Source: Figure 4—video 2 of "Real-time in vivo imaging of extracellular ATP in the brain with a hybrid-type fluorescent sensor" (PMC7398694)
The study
The authors build a fluorescent sensor for extracellular ATP, ATPOS (a bacterial ATP-binding protein labelled with the dye Cy3), and test it in vitro, on cultured neurons and in the cerebral cortex of living, anaesthetised mice.

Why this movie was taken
It tests what the sensor reports when the cortex is stimulated electrically after injection of apyrase, an enzyme that breaks down ATP to ADP and AMP. The sensor complex, injected into layer 2/3 of a C57BL/6 mouse, binds neuronal surfaces; Cy3 brightens with ATP, while Alexa Fluor 488 is an ATP-insensitive reference. Single panel, wide-field view through a craniotomy, showing in pseudocolour the Cy3/Alexa 488 ratio relative to its pre-stimulus baseline (R/R0); no colour scale is given, and the electrode is not labelled in the frames supplied. Stimulus: a 1 s train of 10 mA pulses at 200 Hz from a metal microelectrode. The printed clock gives time from stimulation, from -24 s to 564 s, about 3.3 s per frame. Scale bar 500 µm.

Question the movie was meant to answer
With apyrase present, does the sensor ratio change after electrical stimulation and, if so, where, when and how strongly?

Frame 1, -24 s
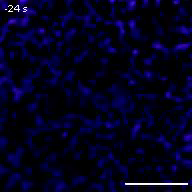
The living cortex is at rest here, 24 s before stimulation, with its extracellular ATP apparently steady. In layer 2/3, neurons, astrocytes, microglia and blood vessels share a narrow extracellular space. ATP is millimolar inside cells but normally kept very low outside, because membrane ectonucleotidases break down what escapes through vesicles, channels or damaged membranes. Released ATP acts on P2X and P2Y receptors until it is hydrolysed, ultimately to adenosine.

ATPOS, anchored to neuronal surfaces, samples this space: ATP binding brightens Cy3, while the Alexa 488 reference corrects for uneven sensor loading. The injected apyrase adds a further sink for ATP. The coming 1 s pulse train should depolarise cells strongly and might also injure some near the electrode, so the test is whether released ATP still reaches and occupies the sensor before apyrase destroys it. A lost or reduced response, compared with cortex lacking apyrase, would support ATP as the source of the signal.

The ratio is uniformly low, with only faint, scattered specks and no coherent focus or front; the specks are probably pixel noise in the ratio rather than cells releasing ATP. Because each point is normalised to its own baseline, this frame cannot show how far apyrase has lowered resting ATP.

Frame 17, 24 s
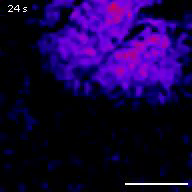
The cortex now answers the stimulus despite the apyrase. The ATPOS ratio stays at baseline until the pulses, rises faintly in one patch by 8 s, clearly by 14 s, and by 24 s covers tissue about 1.1 mm across. Because the pulses lasted only 1 s, cells probably keep releasing ATP afterwards, locally faster than apyrase and native ectonucleotidases can clear it.

The patch's edges advance roughly 100-240 µm between 14 and 24 s, faster than expected for simple ATP diffusion through tortuous extracellular space. This suggests that newly recruited neurons or glia release ATP, perhaps through purinergic signalling or spreading depolarisation, though a rising signal crossing the detection threshold could exaggerate the speed. The rest of the cortex shows no coherent rise.

An oblique strip, probably a blood vessel, stays low while tissue on both sides responds. Changes in blood absorption or pH could also alter the ratio, so persistence under apyrase does not by itself prove that ATP causes the entire rise.

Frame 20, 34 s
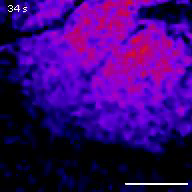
The ATP response is now spreading as a wave through the cortex, and apyrase has not contained it. Its front has sped up: in 10 s the sensor signal advances about 400 µm into the unresponsive tissue and roughly 290 µm sideways, or about 30-40 µm/s (around 2 mm/min), against about 16-24 µm/s in the previous 10 s. Passive diffusion of ATP should carry it only about 70 µm in that time and slow with distance, so cells at the front are probably being triggered to release their own ATP.

The speed falls at the lower end of spreading depolarisation (2-9 mm/min in other work, PMC5602748), in which ATP also leaves cells (PMC6734429), and exceeds the roughly 9-23 µm/s of astrocyte calcium waves in culture (PMC5640625). Depolarisation was not measured, however, and a rising signal crossing the detection threshold could still flatter the speed.

Behind the front the ratio keeps climbing, so sensor occupancy probably still increases and release outpaces hydrolysis. A branching strip, probably a vessel, stays low between responding areas: it lacks signal but does not stop the wave.

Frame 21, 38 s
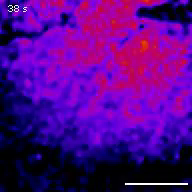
The ATP wave keeps recruiting fresh cortex, and its front has become uneven. In one frame interval (about 3.3 s) it advances roughly 55-145 µm on the flank below the strongest response, but some 220-300 µm on the opposite flank. Over a single interval these values carry much noise; averaged from 24 s the front moves at about 30-45 µm/s, so it is not yet slowing, as it would if ATP were only diffusing from the stimulated site. Uneven speed may reflect local differences in excitability, apyrase or sensor loading, or just a ragged detection threshold.

Tissue behind the front is still climbing, most strongly where the response began, so cells there probably still release ATP faster than it is hydrolysed, although slow sensor binding would look similar. The low vessel-like strips are gradually filling in: the one through the core reaches about three-quarters of its neighbours' signal, up from about half at 28 s, while the one on the opposite flank still has less than half. Scattered light from the tissue around them or a change in vessel calibre could explain this. One isolated spot ahead of the front is probably noise.

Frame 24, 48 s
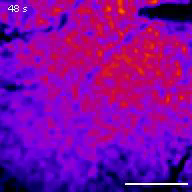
The ATP wave has now recruited nearly all the visible cortex. Over 10 s its front travels roughly 200-450 µm, depending on the flank, and reaches the far margin of the field. It slows to about 20 µm/s on the flank below the core but keeps about 40-45 µm/s on the opposite one, a millimetre or more from where the response began. Sustained speed at that distance strengthens the case that cells at the front regenerate the signal rather than ATP simply diffusing outward; the slower flank may be less excitable or more loaded with apyrase. Spreading depolarisation remains a good candidate, though unmeasured.

Behind the front, the ratio rises strongly in newly invaded tissue but only modestly in the core. ATP release there may be nearing balance with hydrolysis, or the sensor may be nearing saturation.

As the wave surrounds it, another oblique low-signal strip stands out near the far edge, probably a vessel. The older strips dip slightly relative to their neighbours at 42-44 s and otherwise stay at about half to three-quarters of the surrounding signal, so they lag rather than block the response. A persistently unresponsive wedge beside the core may be the electrode or its shadow.

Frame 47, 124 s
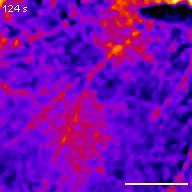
The cortex reaches its peak response and then recovers about halfway. The ATPOS ratio keeps climbing across most of the field until about 84 s, so my earlier suggestion that the core was near balance or sensor saturation at 48 s was premature. By 98 s the fall has begun, and by 124 s the field's average rise is down to about half its peak, everywhere still above the level before the pulses. Cells have probably begun to repolarise and cut their release, letting native ectonucleotidases and apyrase clear the ATP. Lasting injury alone would not explain such broad reversal.

Recovery does not simply retrace the wave: some early-recruited tissue falls quickly, while a patch near the probable electrode stays raised and a central band holds its plateau until about 114 s, perhaps through prolonged release or slower clearance.

The vessel-like strip that lagged through the core now stands above its surroundings. The strip on the opposite flank only draws level, and a raised line appears about 50 µm to one side of it. Slower perivascular clearance is possible, but vessel-calibre or blood-absorption changes, common after spreading depolarisation in other work (PMC11505892), or slight tissue displacement could also produce this pattern.

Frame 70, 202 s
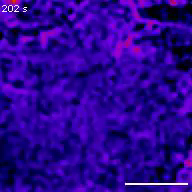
The cortex continues its recovery: release has probably largely stopped, leaving hydrolysis, dilution and sensor unbinding to empty ATPOS. It is not complete, for about a quarter of the peak rise remains at 202 s. The fall is uneven in time. The broad central band that was still raised at 124 s is nearly gone by 138 s, so its excess was only a short delay. The patch beside the probable electrode takes until about 164 s to fade, and a weak remnant persists at 202 s. Cells there may leak ATP for longer after the strongest stimulation or injury. After 164 s the decline is slow, and no second wave appears.

The central vessel-like strips outlast the tissue around them, standing out alone at 138 s before fading by about 164 s; segments near the field margins last longer. This separate time course favours a vascular or optical contribution, though slow perivascular clearance remains possible.

Tissue on the far side of the probable electrode falls somewhat faster than the rest from about 152 s, but stays above its level before the pulses. Faster clearance, bleaching or altered blood volume could explain this, and the ratio cannot distinguish them.

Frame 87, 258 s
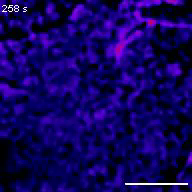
The cortex is now in the slow tail of recovery: its ATPOS ratio drifts down from about a quarter to about a seventh of the peak rise over nearly a minute, with no new focus or second wave. Cells probably no longer release ATP in excess of clearance. The tail could reflect falling residual ATP, but slow sensor unbinding, bleaching or recovering blood flow would look much the same.

The raised signal near the probable electrode now resolves into a thin branch about 400 µm long, running towards the persistent lines beside the electrode. It is clear from 222 s and stays put while the surrounding tissue fades. It runs within about 25 µm of the strip that lagged during the rise. I attributed the 202 s remnant to leaking cells, but a vessel, or ATP lingering around it, now seems more likely. Changes in vessel calibre or blood absorption could sustain this ratio without ATP.

Tissue also darkens at the opposite corner, far from the electrode, so local electrode injury cannot explain all the darkening. Both dark areas are still somewhat above their level before the pulses, apart from the extreme corner, so they are mostly recovering sooner rather than undershooting.

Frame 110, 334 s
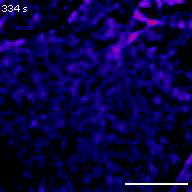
The cortex remains in its slow tail: over 76 s the parenchymal ATPOS ratio sinks from about 14% to 7% of the peak rise, and no focus or second wave emerges. The corner far from the electrode has returned to about its level before the pulses. With release apparently over, any extra ATP left in the tissue is probably low, though the drift could equally be slow unbinding or bleaching.

The branch near the probable electrode holds its position and its excess over the surroundings: it dims a little, as they do, but the step between them does not shrink. By 298 s it appears to join the persistent forked lines beside the electrode; a thin line at the opposite margin also persists. Holding ATP in such narrow tracks for minutes despite apyrase would need continuing local release, whereas a constant offset on a fading background fits a fixed optical change, so a vascular contribution now looks more likely. Prolonged changes in vessel calibre and blood flow follow spreading depolarisation in other work. A small tissue shift since baseline could also leave lines along vessel edges. Damaged perivascular cells leaking ATP cannot be excluded, but the signal does not spread from these tracks in any sustained way.

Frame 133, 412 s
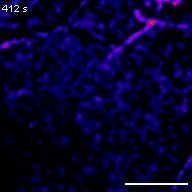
The cortex is still settling, with no renewed ATP release visible: over 78 s the parenchymal ATPOS ratio sinks from about 7% to 3% of its peak rise, and no focus or second wave appears. The corner far from the probable electrode goes further and drops below its own level before the pulses from about 384 s. Returning ATP to rest cannot explain that undershoot; bleaching, altered blood absorption, or apyrase lowering ATP below its earlier resting level could. More than six minutes after a 1 s stimulus, the cells have probably long since restored their ion gradients.

The branch near the probable electrode persists against this fading background and can now be followed for about 500 µm. It probably has not grown; its dimmer end simply stands out better at times, and the brightness at its fork only flickers. A second oblique line, running inward from the opposite margin, is also traceable intermittently. Thin, forked, stationary tracks in separate places fit a vascular network better than leakage from cells injured at the electrode. Altered vessel calibre, blood absorption or slight tissue displacement remain likelier causes than sustained ATP, though the ratio alone cannot exclude perivascular release.

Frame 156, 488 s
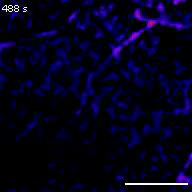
The cortex has by now returned to rest as the sensor reads it: over 76 s the parenchymal ATPOS ratio sinks the last few per cent, and by 488 s the field as a whole matches its level before the pulses, with no new focus or wave. Brief, diffuse brightenings around 438 and 462-468 s fade without spreading, so they look more like noise, movement or blood-volume fluctuation than renewed release. Over most of the cortex so late a return fits slow clearance or slow sensor unbinding, and need not be optical. The corner far from the electrode is now entirely below its earlier level, which points to some local optical drift, such as Cy3 bleaching faster than Alexa 488 or altered blood absorption, or to ATP held below its former rest.

The forked branch near the probable electrode keeps its position and, apart from flicker, most of its strength. The line running in from the opposite margin is now traceable in aligned segments for roughly 600 µm. Side branches at the near branch's inner end come and go, so they are not growth. Long, fixed tracks still fit vessels, probably with lasting changes in calibre or blood absorption, or slight tissue displacement, although perivascular ATP remains untested.

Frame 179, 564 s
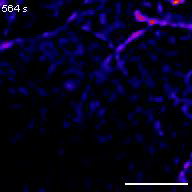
The cortex ends the recording quiet: over these last 76 s the average parenchymal ATPOS ratio stays at about its level before the pulses, with no new focus or wave. Only the tissue far from the probable electrode continues to fade, and it now lies below its own earlier level across the far margin.

The forked tracks near the electrode hold their strength. Their inner end shows two faint limbs, which had appeared separately at the same positions at 538 and 552 s, so these are probably fixed vessel branches near the detection limit, not growth. The undershoot is confined to one side, which argues against uniform Cy3 bleaching; uneven light, sensor loading or blood volume would be needed, or ATP held below its former rest there.

Overall, apyrase did not prevent a field-wide wave that peaked near 84 s, was half reversed by about 125 s and three-quarters reversed by about 200 s, and was essentially gone by the end. Either released ATP outpaced the enzyme, or part of the signal was not ATP; judging how far apyrase reduced it needs stimulated cortex without apyrase.

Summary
Cortical cells normally keep extracellular ATP low because ectonucleotidases degrade what escapes; here injected apyrase adds to that sink. ATPOS on neuronal surfaces reports ATP binding as a rise in the Cy3/Alexa 488 ratio. At rest (-24 s) the ratio is uniformly low. After the 1 s stimulus a patch rises faintly by 8 s and clearly by 14 s. It then spreads as a wave that speeds up from about 16-24 µm/s (14-24 s) to about 30-45 µm/s, slows later on one flank only, and covers nearly all the field by 48 s. Cells at the front are probably triggered to release their own ATP, since diffusion alone should be slower and decelerate. The signal climbs to about 84 s, is falling by 98 s, and is about half reversed at 124 s and three-quarters at 202 s, probably because release stops while hydrolysis continues. A slow tail brings the field back to its earlier level by about 488 s, with no second wave; tissue far from the presumed electrode ends below it. Narrow, fixed, forked tracks, probably vascular, persist near the presumed electrode and at the opposite margin.

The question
Yes, the ratio changes despite apyrase, and the movie shows clearly where and when: a local onset (8-24 s), a travelling wave (24-48 s), a field-wide peak near 84 s and recovery (half by about 125 s, three-quarters by about 200 s, complete over most tissue by about 488 s). It answers "how strongly" only in relative terms: the rise far exceeds baseline fluctuation and is strongest where the response began, but without a colour scale R/R0 cannot be read. The paper's companion recording without apyrase (Figure 4—video 1) helps. There the response is visible by 2-4 s, takes about 170 s to fall to half, and keeps about a third of its peak at 564 s, against about 125 s and almost nothing here; if both use the same display range, its peak is about 1.5 times higher. That fits apyrase delaying, weakening and shortening the signal, so much of it is probably ATP. With one recording of each, though, placement and animal may also differ, and inactivated enzyme was not among the recordings compared. Overall, partly answered.

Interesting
First, the spreading front moves at about 1-2.7 mm/min, reaching the lower end of spreading depolarisation (2-9 mm/min, PMC5602748), and a similar wave crosses the cortex without apyrase. A depolarisation wave could drive the release, with ATP as a product more than the carrier; I am moderately confident. Recording DC potential and extracellular potassium alongside ATPOS, with and without NMDA-receptor blockade, would test this.

Second, a vessel-like strip through the core lags during the rise, then exceeds its neighbours, and a track within about 25 µm of it lasts to 564 s. At the opposite flank the lasting line runs about 50 µm beside a strip that mostly stays low. Strips in the companion recording also go from low to high during the fall, so this does not need apyrase. Lasting changes in calibre or blood absorption, or slight tissue displacement, seem likelier than perivascular ATP. I am moderately confident they are vascular, but unsure of the cause. Labelled plasma, two-photon imaging and an ATP-insensitive sensor would separate these.

Third, the slow tail takes minutes. Between 202 and 564 s the companion recording loses only about a fifth of its remaining signal, whereas here nearly all of it goes, so bleaching common to both is unlikely to explain the whole tail, and slow removal of residual ATP by apyrase becomes likelier; my confidence is moderate. The one-sided undershoot far from the electrode is different and could be uneven bleaching, altered haemodynamics or ATP below its former rest; my confidence in any one is low. Unstimulated recordings under the same illumination, with and without apyrase, would isolate bleaching; an ATP-insensitive sensor in stimulated cortex would reveal haemodynamic drift.

